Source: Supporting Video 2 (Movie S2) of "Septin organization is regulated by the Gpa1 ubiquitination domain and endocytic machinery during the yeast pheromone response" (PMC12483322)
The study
The authors image living budding yeast (Saccharomyces cerevisiae, MATa haploid) held in a microfluidic device with mating pheromone, and ask how the G-protein alpha subunit Gpa1 influences where septins are placed, using mutants, line scans along the cell edge and modelling.

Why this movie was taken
It gives full time courses for example cells used to illustrate a classification of septin profiles. Top row: wild-type GPA1. Bottom row: gpa1G302S, a hyperactive mutant that disrupts binding of the regulator that turns Gpa1 off. Left: fluorescence, Bem1-GFP (green, polar cap) and Cdc3-mCherry (magenta, septin), with two cells outlined (cell 1 cyan, cell 2 yellow). Middle: each outlined cell's Bem1 and Cdc3 edge profiles against position, with 0 the polar cap centre. Right: the class (1 to 6, categories without inherent order) assigned to each cell's septin profile. Pheromone 300 nM; clock in minutes, 0' to 720', one image every 20 min. Scale bar length not stated for the movie.

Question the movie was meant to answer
Where are septins relative to the polar cap over time in each genotype, and how do cell shape and assigned class change, if at all?

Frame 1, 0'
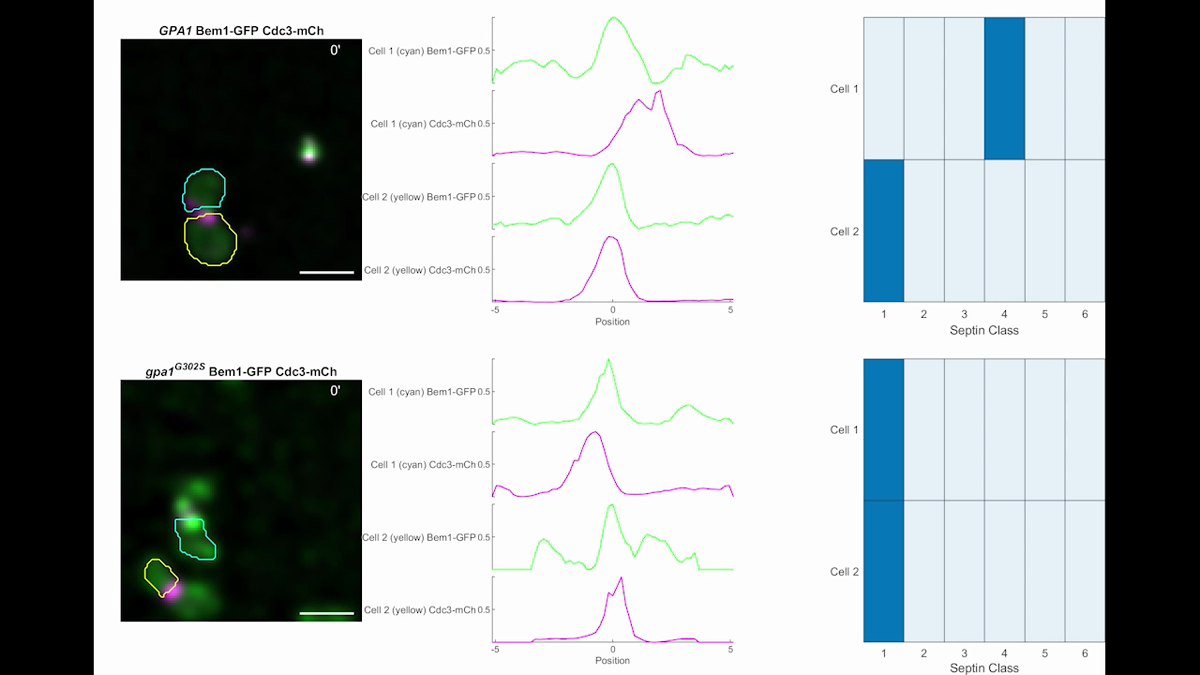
These are haploid MATa budding yeast about to be followed through 12 hours in 300 nM pheromone. Pheromone receptor activation loads Gpa1 with GTP and frees Gβγ, which drives MAPK signalling and, through Far1 and Cdc24, local Cdc42 activation. Bem1, a scaffold for that polarity machinery, marks the cap where growth is directed. Cdc3 reports septins, filament-forming proteins that build the bud-neck collar in dividing cells and, in other work, typically settle around the base of the mating projection. Wild-type Gpa1 is switched off by its RGS protein, Sst2; gpa1G302S escapes that control, so the comparison asks whether excess Gpa1 activity changes where septins sit relative to the cap.

At 0', neither genotype shows a mating projection: the outlined cells are small and compact. Cdc3 is concentrated where the two wild-type cells meet, and where mutant cell 2 abuts a neighbour, so these are probably bud-neck or recent division-site septins rather than pheromone-built structures. Wild-type cell 1 has Cdc3 displaced to one side of its Bem1 peak (class 4), while cell 2's signals coincide (class 1). Both mutant cells are class 1, although cell 1's Cdc3 peak is slightly offset. Overlap here may therefore reflect Bem1 and septins sharing a division site, not a response to pheromone.

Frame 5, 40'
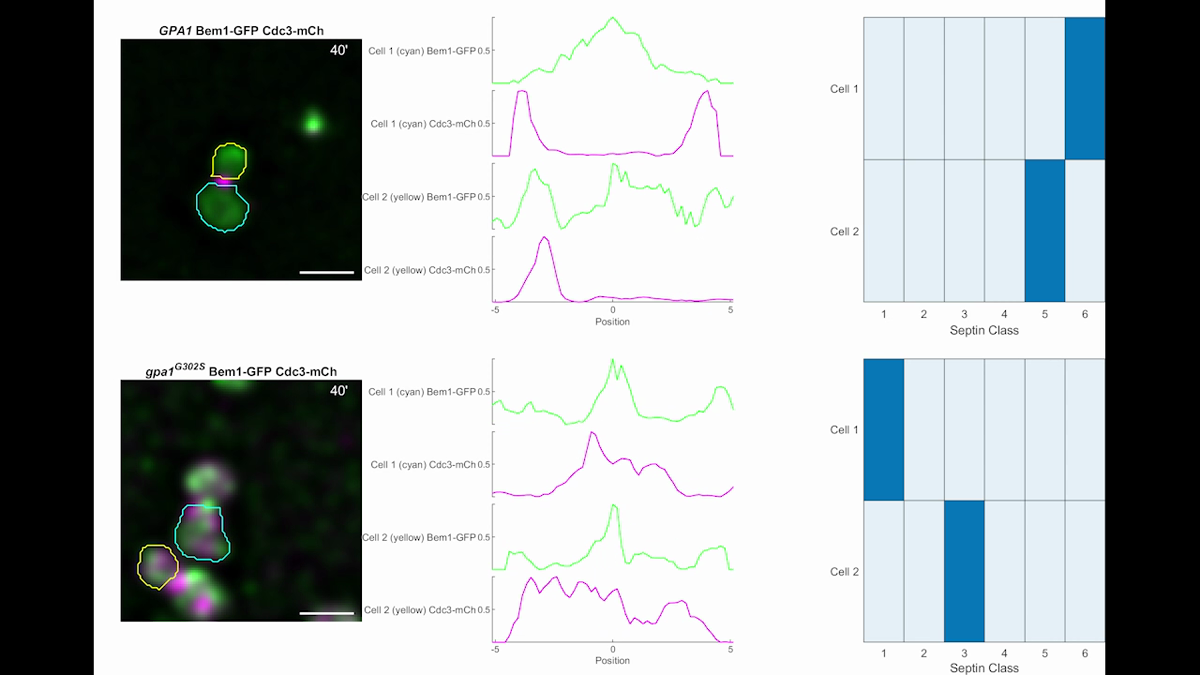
The wild-type mother is going through a budding cycle rather than a mating response. The full-sized upper partner seen at 0' is no longer beside it at 20', probably lost from the pair; in its place is a bud about one third of that size, which doubles in area by 40' while compact Cdc3 stays at the neck. Bem1 is more concentrated in this bud than in the mother, most strongly in the half away from the neck at 40', as expected when polarity directs bud growth. The cell 1 and cell 2 labels also change owner after 0', so their class changes do not trace single cells. The mother's Bem1 is diffuse, with only a broad edge peak away from the neck at 40'. Cdc3 lies opposite (class 6), and its two end peaks are probably one neck patch split by unwrapping the cell edge. The bud's edge trace has no dominant peak (class 5) because Bem1 fills much of it.

The mutant outlines nearly double in area by 40', too fast for growth alone, so the cell edges are probably poorly defined here; no projection forms. Cell 1 keeps a narrow Bem1 cap near its neighbour, with Cdc3 broader but still overlapping (class 1). Cell 2's edge Cdc3 spreads out by 40' (class 3). This could reflect septin disassembly, but a bright junctional patch lies just outside its outline, so its exclusion may exaggerate the change.

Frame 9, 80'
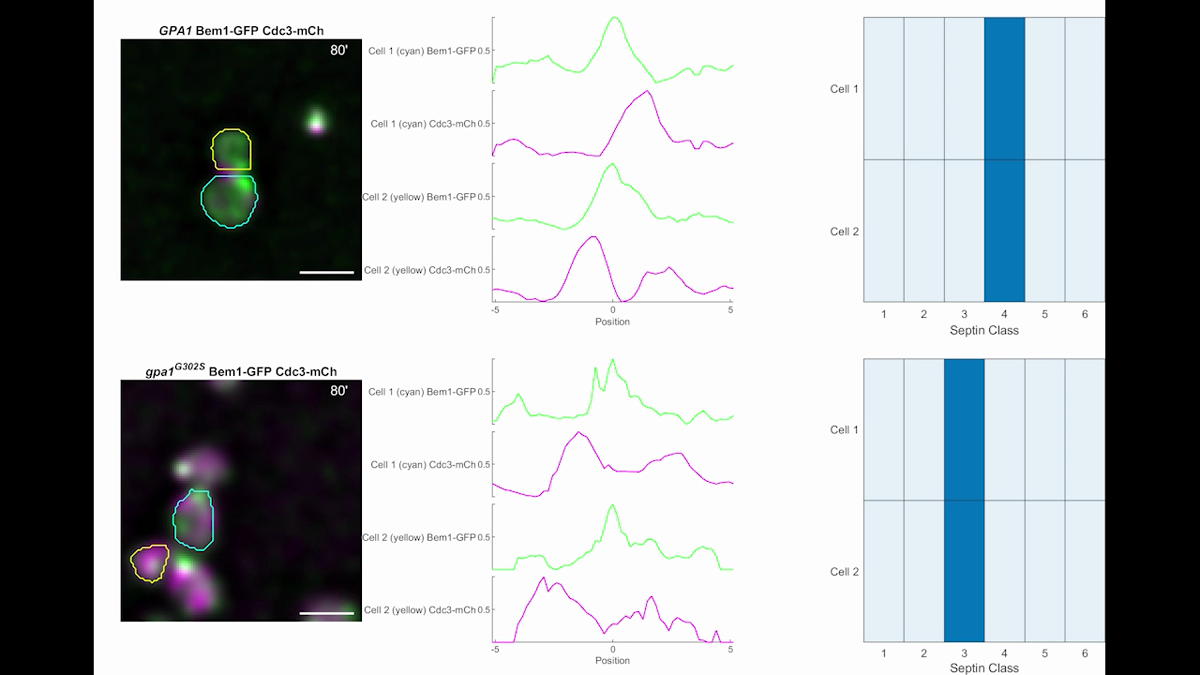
The wild-type pair has probably finished dividing and is now polarizing beside its old division site; in other work, cells past G1 complete cytokinesis before growing toward pheromone (PMC9394524). At 60' Bem1 returned to the junction, where its peak coincided with Cdc3 in both cells (class 1), as expected when polarity proteins revisit the neck around cytokinesis. By 80' the compact Cdc3 patch has lost about half its brightness and Bem1 forms a bright cap at the edge of the contact, mainly in the larger cell. Cdc3 now peaks to one side of Bem1 in both cells (class 4), and in cell 2 it dips close to the cap centre. The septin collar is thus probably disassembling as a pheromone-driven cap forms next to it, although signal from the touching partner could contribute to either profile.

Mutant cell 1 is narrower, and its Cdc3, already on both flanks but unequal at 60', becomes broader and more even by 80' (class 4 to 3). Cell 2 stays class 3. Its junctional Cdc3 patch is dim at 60', consistent with collar disassembly, but by 80' Cdc3 is again bright on the neighbour's facing end beside that neighbour's Bem1 cap, so some may have moved or reassembled there. No clear projection has formed.

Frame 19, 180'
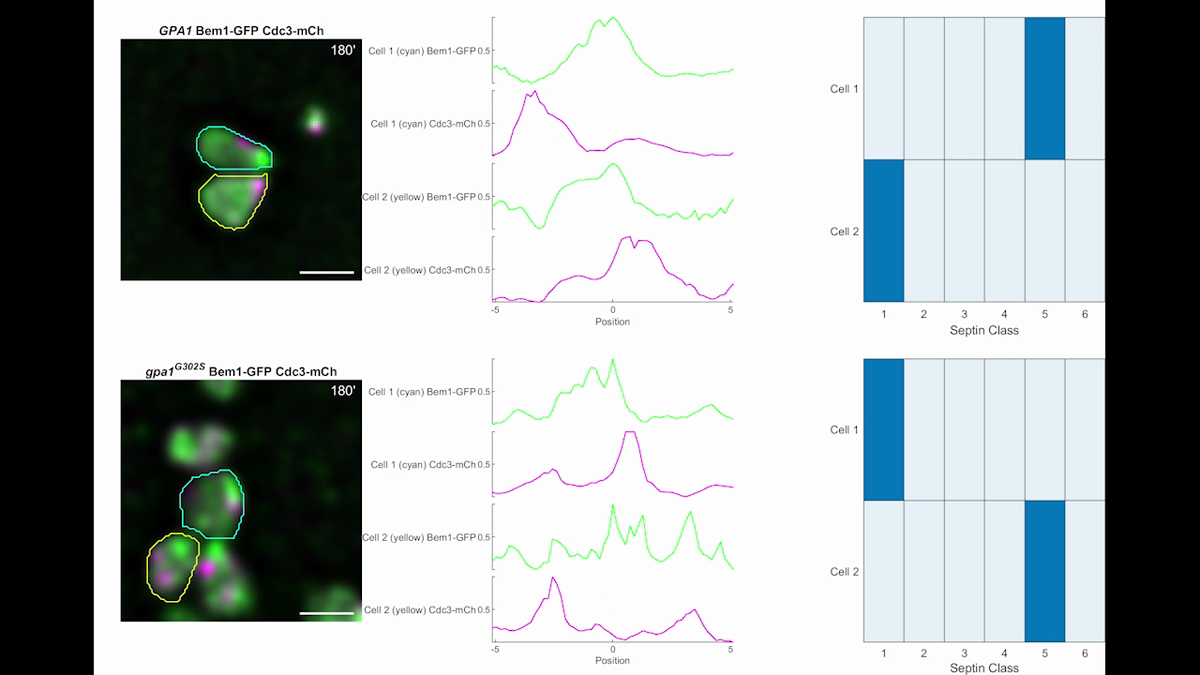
The upper wild-type cell is now building a mating projection, and its septins fall behind the growing tip; the lower cell has only a pointed corner where it meets its partner. Following cells by position (labels swap again between 100' and 120'), the upper cell lengthens and tapers toward its Bem1 cap from 100-120' on. Its Cdc3 flanks the cap at 100', then becomes one-sided and sits farther back by 180' (class 5). Septins probably stay near the projection base while Cdc42-directed growth carries the cap forward. The lower cell also has flanking Cdc3 at 120', but by 180' its Bem1 has broadened and Cdc3 occupies the corner where the cap had been. Its class 1 thus probably reflects a weakened or shifted cap.

Mutant cell 1 has rounded and enlarged, so its earlier elongation was not a lasting projection. From 140' to 180' Cdc3 and Bem1 converge on one side (class 5 to 1), the opposite of the wild-type upper cell. Cell 2 grows too, but its patchy Bem1 gives a poor reference point, so its changing classes may partly reflect unstable polarity. An unoutlined mutant neighbour holds a compact Bem1 cap with a Cdc3 patch beside it at 180'.

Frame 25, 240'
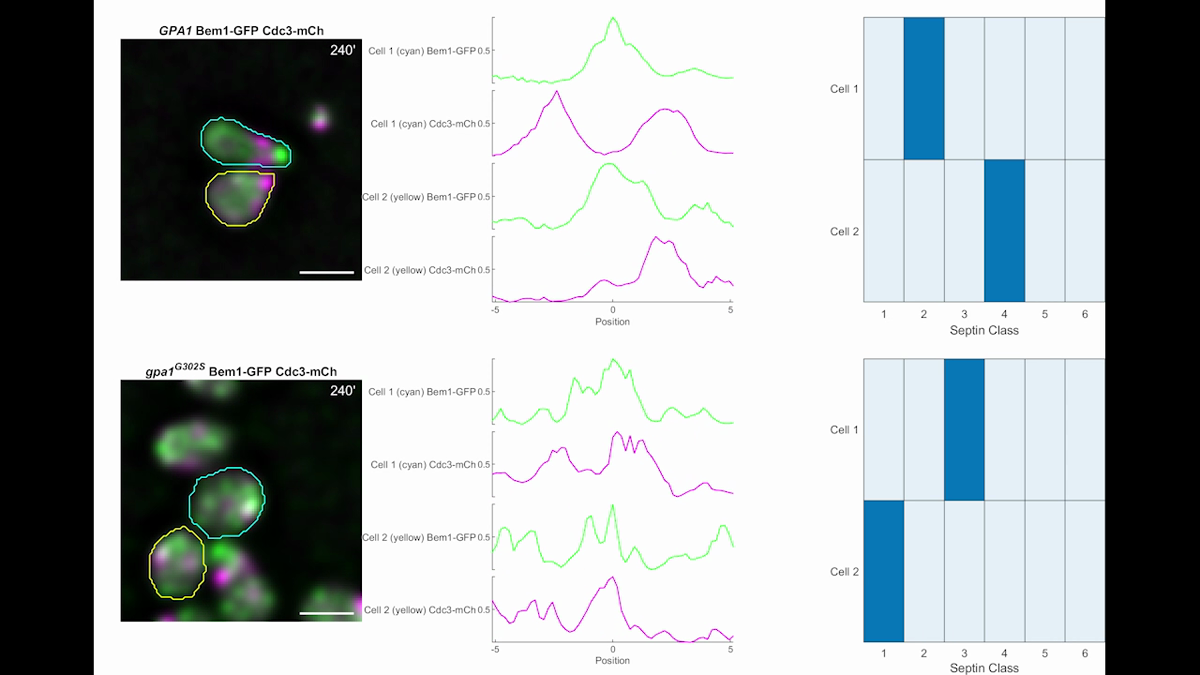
The upper wild-type cell now has septins on both sides of its growing projection. As the tapered end lengthens, Bem1 stays compact at the tip. The weak second Cdc3 flank seen at 180' strengthens by 220', and by 240' two clear peaks flank a septin-poor cap (class 5, then 3, then 2). Cdc3 now spans the projection behind the tip, so this is probably a collar viewed from the side, filled in where the earlier one-sided septins were incomplete. The peaks move apart from 220' to 240', as expected if insertion of new membrane at the cap displaces septins rearward; in budding cells, polarized exocytosis opens the hole in the new septin ring (PMC3730058). The lower cell briefly focuses Bem1 at its corner at 220', then broadens it again; Cdc3 ends to one side (class 4), without a clear projection, though the neighbour's collar may contribute.

Both mutant cells enlarge but stay rounded. Cell 1 keeps Cdc3 overlapping or close beside Bem1; its class changes from 1 to 3 at 240', yet the main Cdc3 peak then sits on the Bem1 peak, with a second weaker one farther off. Cell 2's Cdc3 now coincides with its Bem1 reference peak (class 1), but Bem1 remains patchy. Poor septin exclusion from the cap could reflect excess Gpa1 activity, or simply the lack of sustained tip growth.

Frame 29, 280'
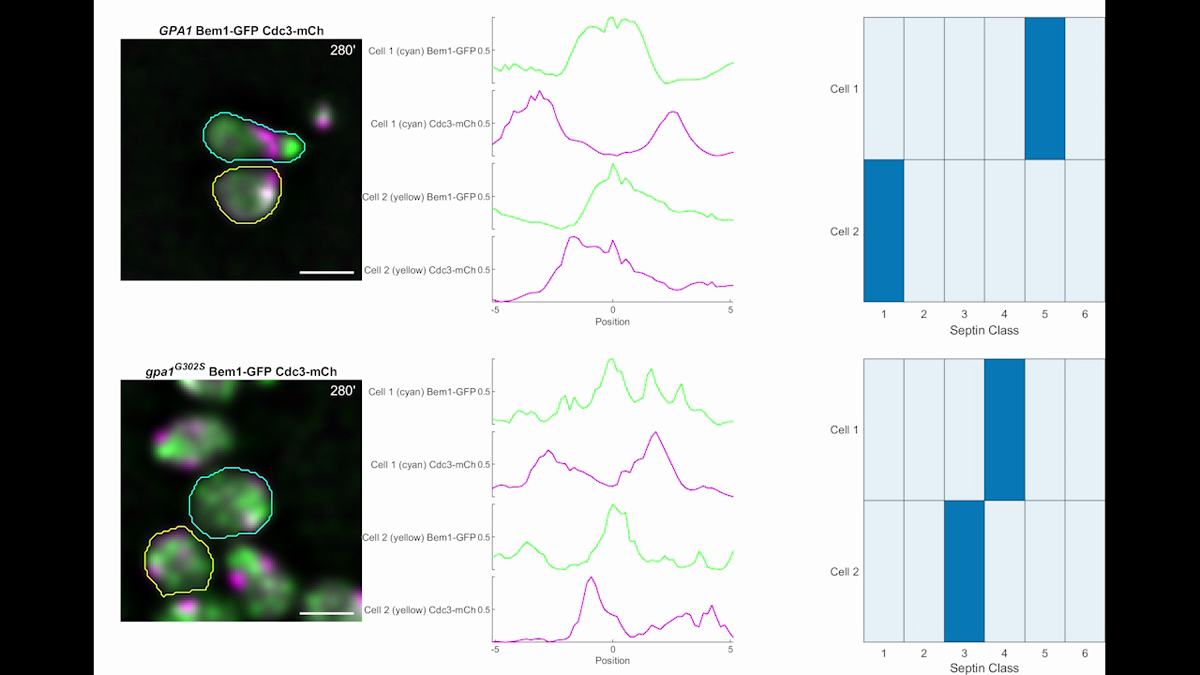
The upper wild-type cell keeps extending its projection and leaves its septins behind. Bem1 stays at the advancing tip, now separated from the Cdc3 band by a septin-poor gap. One Cdc3 peak moves clearly farther from the cap while the other shifts little, and the class goes from 2 to 5. The second peak dips at 260' but by 280' is about as strong, relative to the first, as at 240', so the collar persists on both sides and its two sides simply lie at different distances from the cap.

The lower cell's Bem1 is patchy at 260', then refocuses by 280' beside the corner septins, overlapping Cdc3 (class 4, then 3, then 1). Overlap here probably marks a newly placed cap that has not yet cleared septins.

Both mutant cells enlarge without projections. Cell 1 has a sharp Bem1 peak at 260' that splits by 280'. Its Cdc3 is scored as displaced (class 4), but coincides with a secondary Bem1 peak, so the reference cap may have shifted more than the septins. Cell 2 forms a clearer Bem1 peak with Cdc3 close on one side (class 4, then 3), so focused polarity has not yet produced directed growth.

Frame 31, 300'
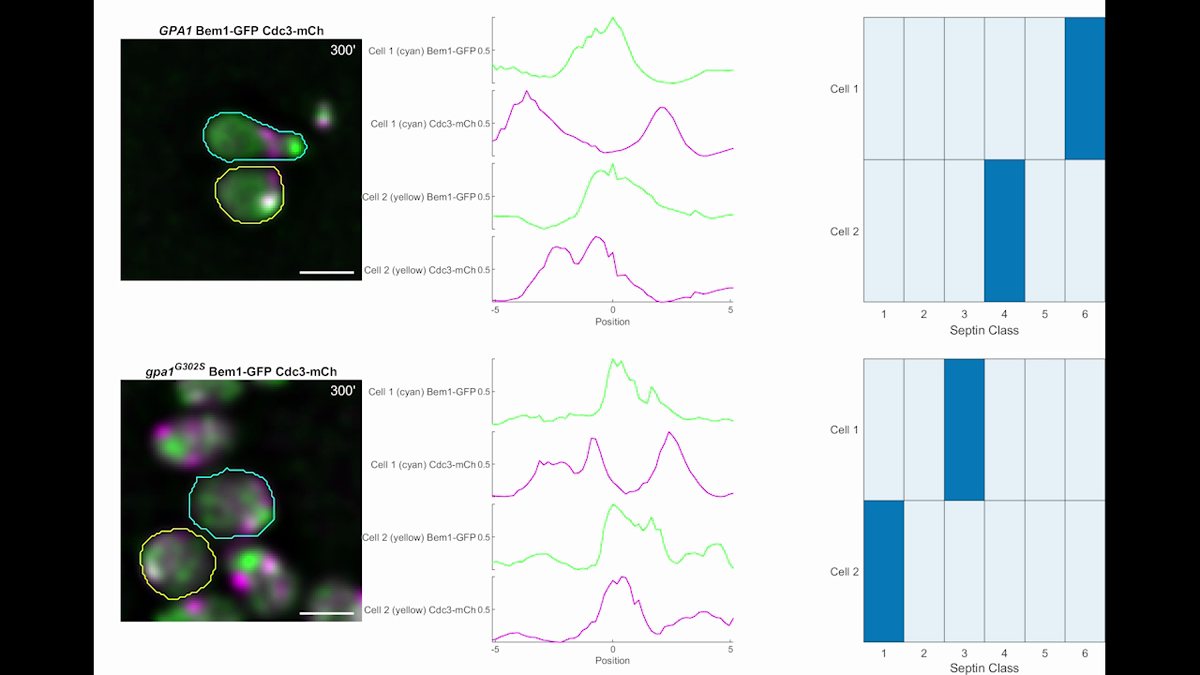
The upper wild-type cell keeps its mating projection, with Bem1 focused at the tip and Cdc3 in a band behind it, so polarity and septins remain separate. Its class changes from 5 to 6, but the two Cdc3 peaks keep almost the same spacing and shift together relative to Bem1. The cap centre has probably moved sideways across the tip while the collar stayed in place. The projection lengthens little over this interval.

The lower cell holds a compact Bem1 cap beside its corner septins. Cdc3 now resolves into two peaks on one side, one still close to the cap (class 1 to 4), so septin clearance may be starting but is incomplete.

In mutant cell 1, the split Bem1 signal consolidates, and Cdc3 peaks on either side with a dip between them (class 4 to 3). Cell 2 enlarges and its broad Bem1 cap again coincides with Cdc3 (class 3 to 1), probably because its cap has shifted toward the septins or the septins have reassembled there. An unoutlined mutant neighbour now separates the two markers much more clearly: a compact Bem1 cap at its tapered end lies between two bright Cdc3 patches, with little Cdc3 at the cap centre. Mutant cells can thus exclude septins from a focused cap.

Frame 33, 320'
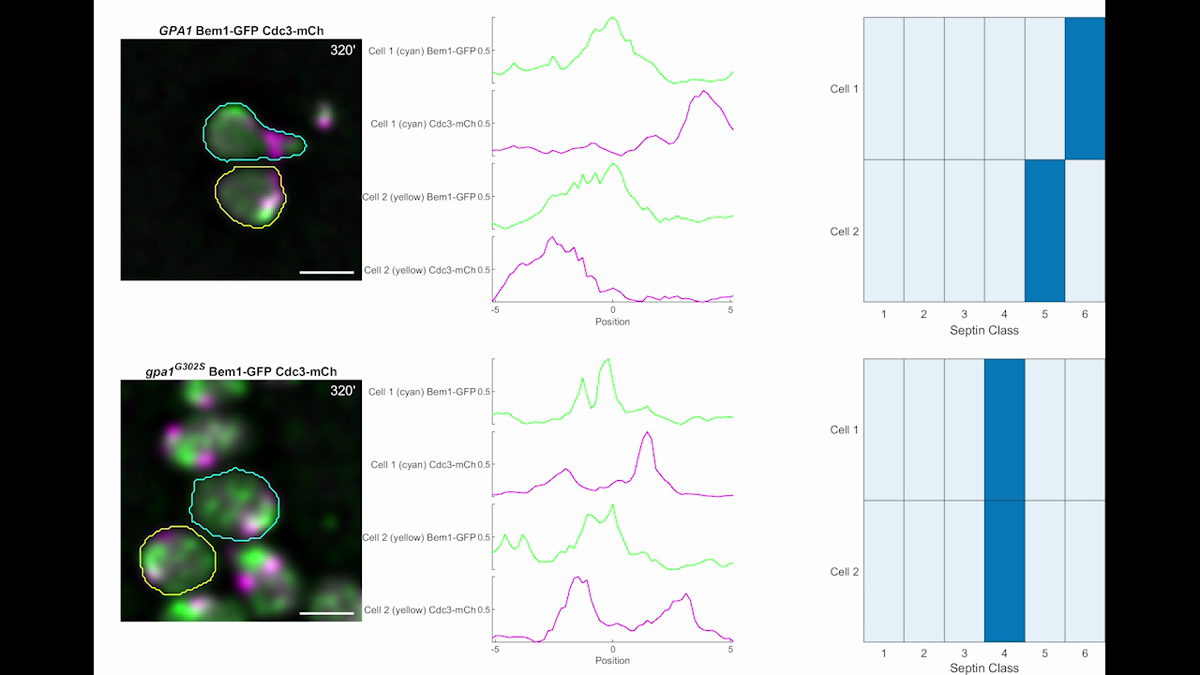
The upper wild-type cell has withdrawn polarity from its projection and left the septins behind. Bem1 no longer forms a bright tip cap; its strongest edge signal is now a broad zone on the cell body, while Cdc3 remains concentrated at the projection neck. Class 6 is unchanged but means something different: Cdc3 now forms one distant peak because the reference cap has moved. The Cdc42 polarity site has probably collapsed and begun to relocate; in other work the polarity site of mating yeast can disassemble and reform elsewhere on the cortex (PMC10569529). No second projection is visible yet.

The lower cell's Bem1 cap moves along the edge away from its corner septins, leaving little Cdc3 at the cap centre (class 4 to 5). Separation here thus probably comes from cap movement as much as septin clearance.

Both outlined mutant cells remain rounded and are now class 4. Cell 1's Bem1 splits again with Cdc3 mainly on one side, while cell 2's Cdc3 goes from coincident to unevenly flanking, supporting transient exclusion without a projection.

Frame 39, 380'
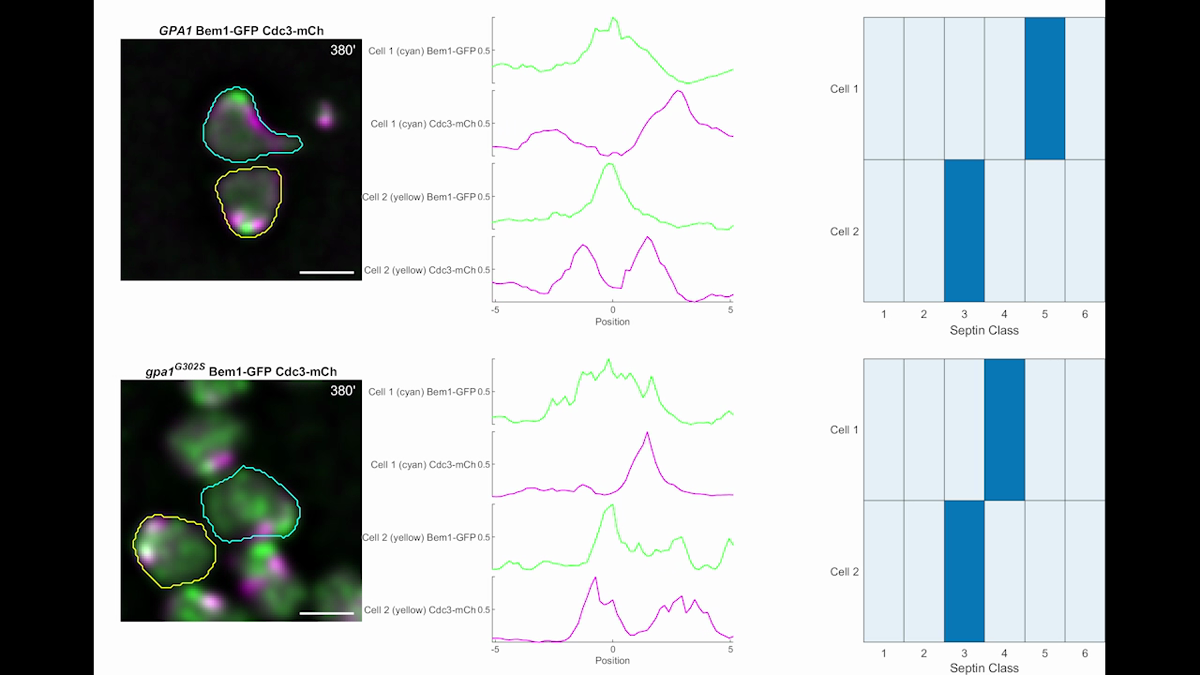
Both wild-type cells now build around new polarity sites. The upper cell commits to the second site suspected at 320': Bem1 sharpens into a cap on the cell body, which bulges beneath it by 380', while the old projection stays capless and thins. Cdc3 leaves the old neck and spreads along the flank toward the new cap, with a weak second flank opposite (class 6 to 5). Septins are probably being recruited or redistributed toward the new projection base.

The lower cell's cap moves to the end farthest from its partner, leaving Cdc3 behind at 340' (class 5). Once the cap settles, Cdc3 gathers beside it at 360' and flanks it almost equally by 380' (class 4, then 3) as that end tapers. The corner signal fades meanwhile and a streak of Cdc3 lies along the edge between corner and cap at 340', so the septins may have shifted toward the cap or been replaced by new assembly; the movie cannot tell these apart.

The outlined mutant cells enlarge without projections. Cell 1 keeps one-sided Cdc3 beside broad, multi-peaked Bem1 (class 4). Cell 2's brief class 2 at 340' reflects a transient Bem1 spot across the cell; by 380' Cdc3 again overlaps its cap (class 3), so exclusion remains poor. The unoutlined neighbour keeps Cdc3 on both sides of its cap, so poor exclusion is not shared by every mutant cell.

